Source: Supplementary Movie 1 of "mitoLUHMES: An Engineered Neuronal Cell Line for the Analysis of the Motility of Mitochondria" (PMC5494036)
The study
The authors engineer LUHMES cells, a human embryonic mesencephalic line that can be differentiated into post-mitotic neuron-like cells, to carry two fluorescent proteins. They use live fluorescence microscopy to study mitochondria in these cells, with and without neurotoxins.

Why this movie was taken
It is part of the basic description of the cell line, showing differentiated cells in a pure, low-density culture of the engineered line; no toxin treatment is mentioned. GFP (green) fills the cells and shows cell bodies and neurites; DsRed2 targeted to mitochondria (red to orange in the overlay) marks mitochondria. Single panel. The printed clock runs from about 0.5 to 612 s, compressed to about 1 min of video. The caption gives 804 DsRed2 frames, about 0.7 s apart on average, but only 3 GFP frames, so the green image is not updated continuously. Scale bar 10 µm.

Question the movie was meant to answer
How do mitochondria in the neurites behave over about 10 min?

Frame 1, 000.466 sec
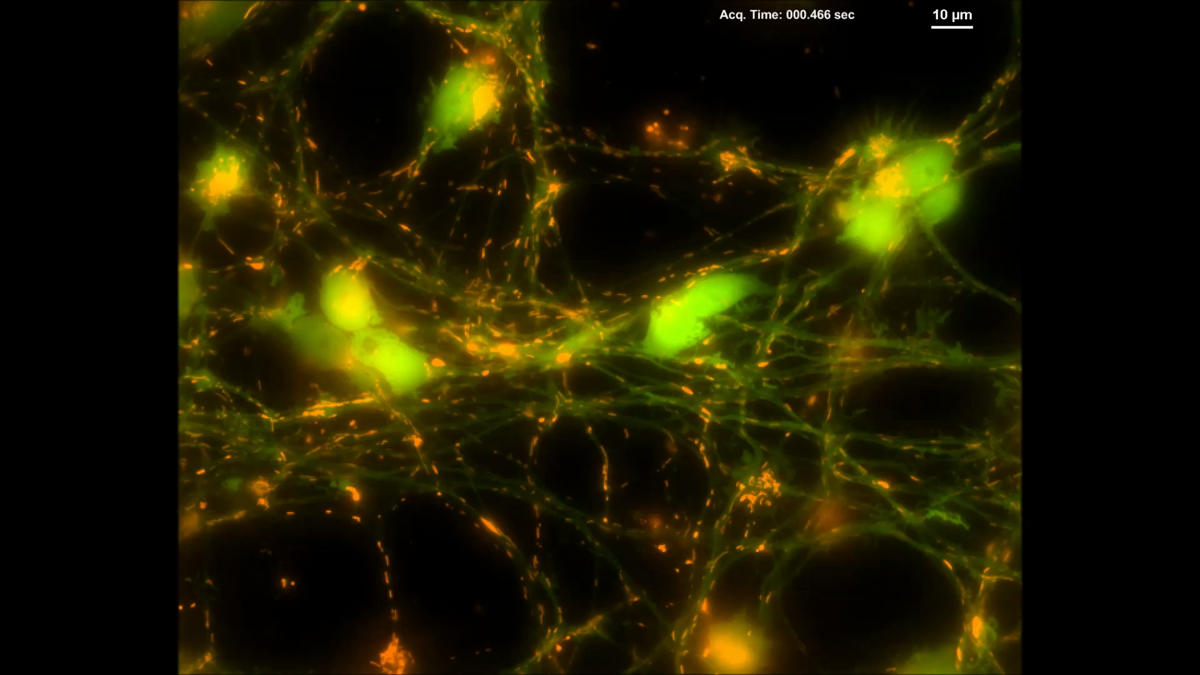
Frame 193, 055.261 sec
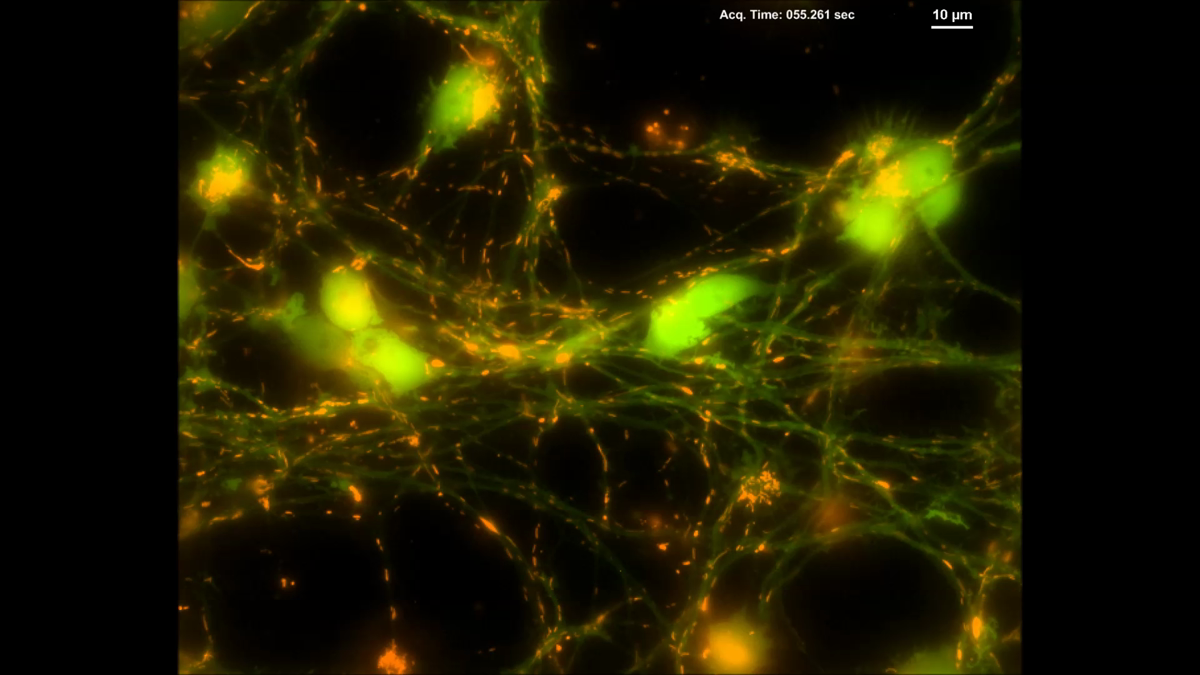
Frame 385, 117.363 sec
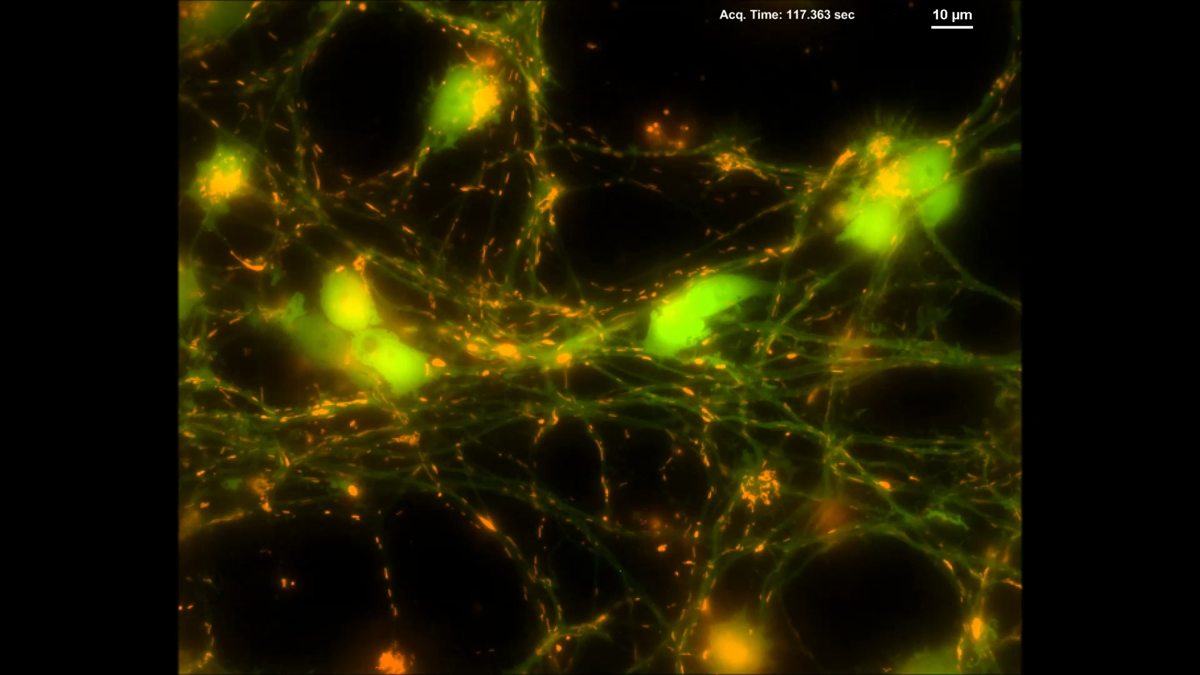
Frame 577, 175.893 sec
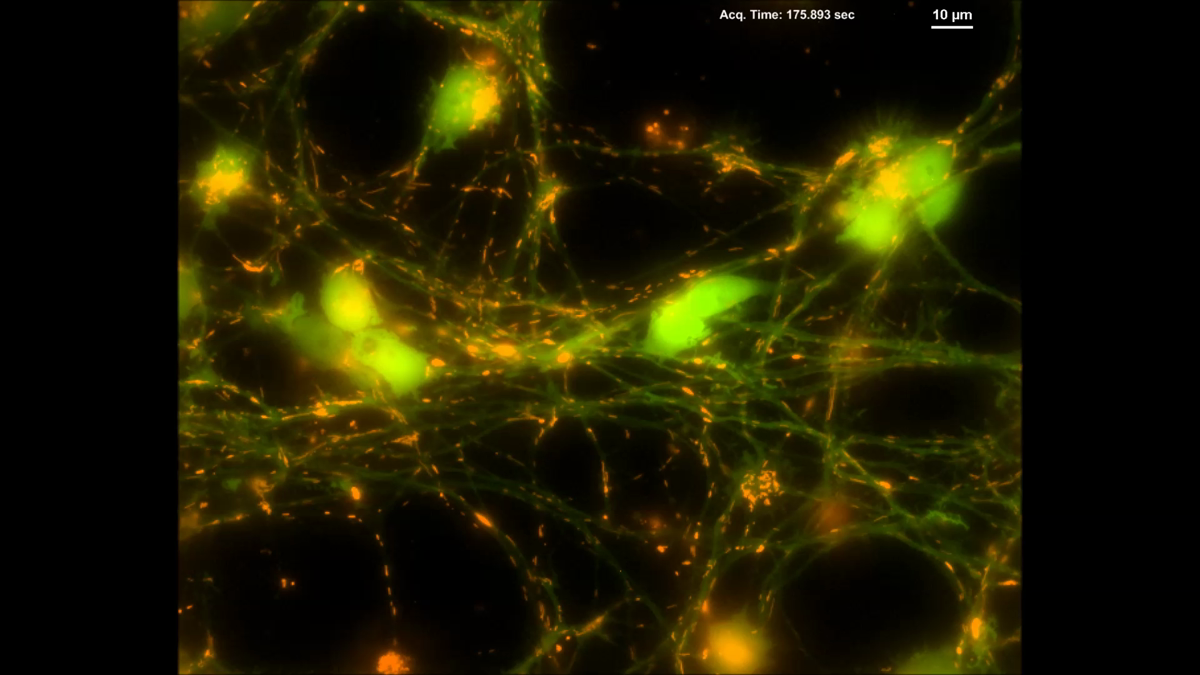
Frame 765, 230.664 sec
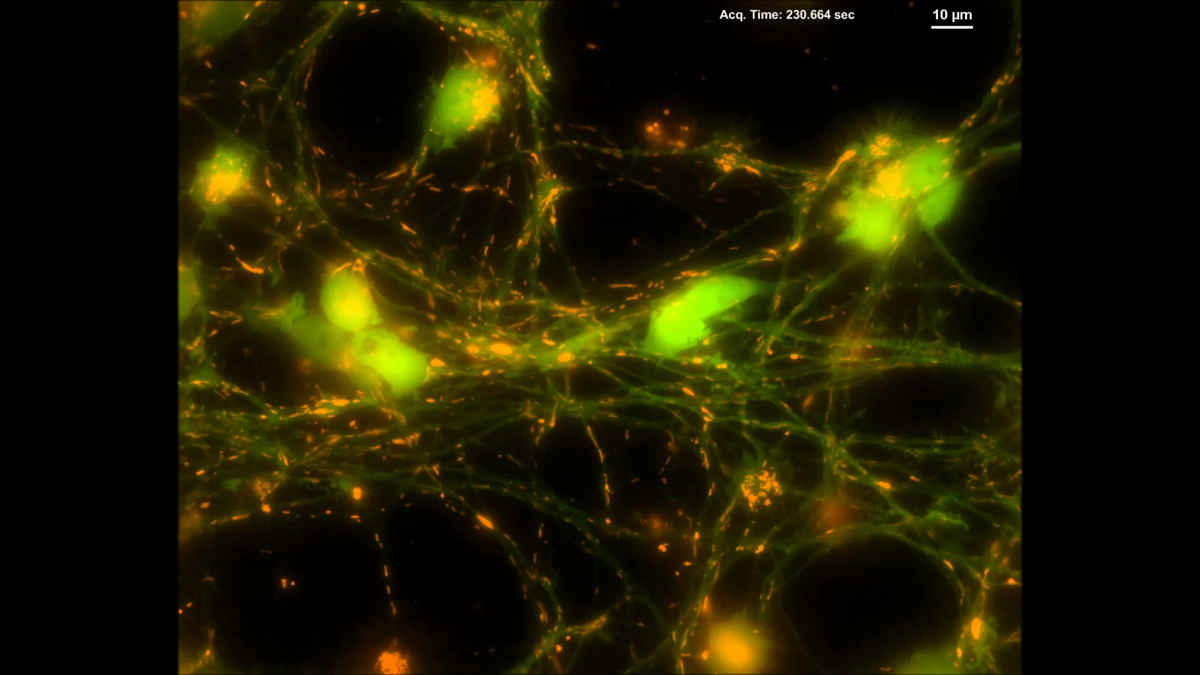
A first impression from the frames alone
Position turnover is strongly non-exponential, implying a wide range of residence times. Seen (note measurements): about 93% of places are kept over 4 s, about two-thirds over a minute and about 30% over 612 s. Inference: a single constant loss rate fitted to one minute would leave under 2% after ten minutes, and one fitted to 4 s would leave only about a third after one minute. The population therefore cannot be simply mobile or docked with one exchange rate. A long-lived docked class, or motile units that repeatedly return to favoured sites, would explain it. Replaced mitochondria that look docked, chance overlap and detection noise could contribute.

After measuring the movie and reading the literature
Mitochondria stay put for seconds to many minutes
In one field of human neuron-like cells, mitochondria keep their places for anything from a few seconds to ten minutes or more, so no single leaving rate describes them, which fits the familiar mix of moving, briefly pausing and anchored mitochondria.

Mitochondria in neurites travel, pause and dock. The first reader noticed that occupied places in Supplementary Movie 1 are lost fast at first and slowly later, and argued that one leaving rate cannot explain this. I tested it on about 640 detected mitochondria per frame outside cell bodies, in one field of one culture. Mechanism cannot be tested here, and single neurites were not separated.

The numbers hold: of brighter mitochondria, 89% of places are still occupied after 4 s, 66% after 60 s and 30% after 600 s. Crowding matters. Positions slid along the same neurites are occupied by chance 14% of the time, so net retention at ten minutes is 15-23%. Synthetic spots with a single 120 s lifetime, inserted in the real frames, showed 22% apparent retention when almost none survived, so the raw ten-minute tail alone is weak evidence. Static synthetic spots were found 99% of the time, so flicker is not the cause.

The stronger evidence is from identities. Newly arrived mitochondria leave at 0.042 per second after 10-20 s in place, but at 0.002 per second after 320 s. 264 synthetic spots with one true rate, tracked the same way, gave a nearly flat rate of 0.006-0.013 over those ages. Against this, forward tracks beyond one minute do not decline differently from the one-rate control, and 7 of 25 blocks show little or no ten-minute tail. Correcting neurite movement raises late survival slightly and leaves the shape.

The plain explanation is a mixture of transported, briefly pausing and long-docked mitochondria; brighter ones stay longer. The claim that mobile plus docked with one exchange rate is impossible is not supported: two rates describe the registered curve to about 1.3 percentage points rms, and class number cannot be decided. Returns to favoured sites are suggested but not shown: 10 of 46 vacated sites against 1 of 50 neighbours refilled under a strict test, fewer under stricter ones, and the images show moving neurites.

In Movie 6, a sparse neurite, 9 of 10 places were occupied 438 s later while movers passed: the same mixture with far more stable residents.

The source paper reports 1-20 s pauses, static and motile classes and counts of both, but no residence curve in the text or in Figs 3, 5, 6, 8, 9 and S2. The nearest work opened already describes short pauses within a motile state and a long stationary state with rare exchange. What remains new is a quantified curve for an expected behaviour, of modest interest.

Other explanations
1. Chance overlap or detection noise alone: under 5%. Chance is 14%, not 30%, and injected static spots are found 99% of the time; but it supplies about half of the raw 30%, up to 22% in dense places. The identity control in a check is the stronger evidence.
2. Neurite motion making docked mitochondria look lost: contributor, not sole cause. Smooth registration raises raw survival from 0.642 to 0.679 at 60 s and 0.295 to 0.342 at 600 s; the shape stays non-exponential.
3. Returns to favoured sites (about 15% as an important contributor): loose test 41% of 495 vacated sites refilled in 120 s against 11% of 1228 nearby positions. Requiring true emptiness: 32% of 99 against 6.6% of 136, 10 of 46 against 1 of 50, 3 of 26 against 0 of 30, 1 of 10 against 0 of 18; the 3 montage examples show moving neurites or neighbours. Direction is consistent, identity of the refilling mitochondrion and neurite motion are not resolved. Not established.
4. Different neurites each with one rate: blocks differ (60 s survival 0.26-0.73) and mix several neurites, so not excluded; most single blocks are themselves non-exponential.
5. Bright or large mitochondria dock longer: supported as contributor (300 s survival 15% dimmest, 57% brightest), partly because the tracker loses dim spots.
6. Mobile plus docked with one exchange rate, which the first reader ruled out: not excluded once brief pausing, chance and neurite motion are allowed (rms 0.013).

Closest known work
NEAREST: PMC4749546 (opened, passages), retinal ganglion cell dendrites. It describes, citing Obashi and Okabe 2013 for axons (not opened), motile units alternating short runs and short pauses, plus a stationary state lasting long, with rare transitions. This is the explanation given here. Left as new: only a ten-minute place-survival and age-dependent leaving curve with chance and injected controls, in LUHMES neurites.
PMC6579510 (opened, passages): zebrafish axons; pauses with decay constants 1.94, 1.97 and 3.2 s, pauses over 20 s tied to slow states and reversals, more pausing near stationary mitochondria. Same: several pause time scales. Differs: follows movers, no ten-minute place survival.
PMC8216566 (opened, passages): model with stationary and motile pools and a constant restarting rate; the present curve does not refute it.
PMC13601522 (opened, passages): human iPSC neurons, 10-15 min imaging, stationary/motile counts and entry-exit events at terminals; no residence distribution in the passages read.
PMC4705540 and others seen only as search hits, not opened.

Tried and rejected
Chance near 30% (measured 14%). Drift, bleaching, saturation as causes. Single exponential. Neurite motion as whole cause. Declining leaving rate as a tracking artefact: injected one-rate spots give a flat rate. Strong site-return claim: the first 41% against 11% shrank to few events under strict emptiness. First Movie 6 survival discarded because it included drawn text; repeated in a check. The claim that two states with one exchange rate are impossible: dropped. Checks crashed and gave nothing.

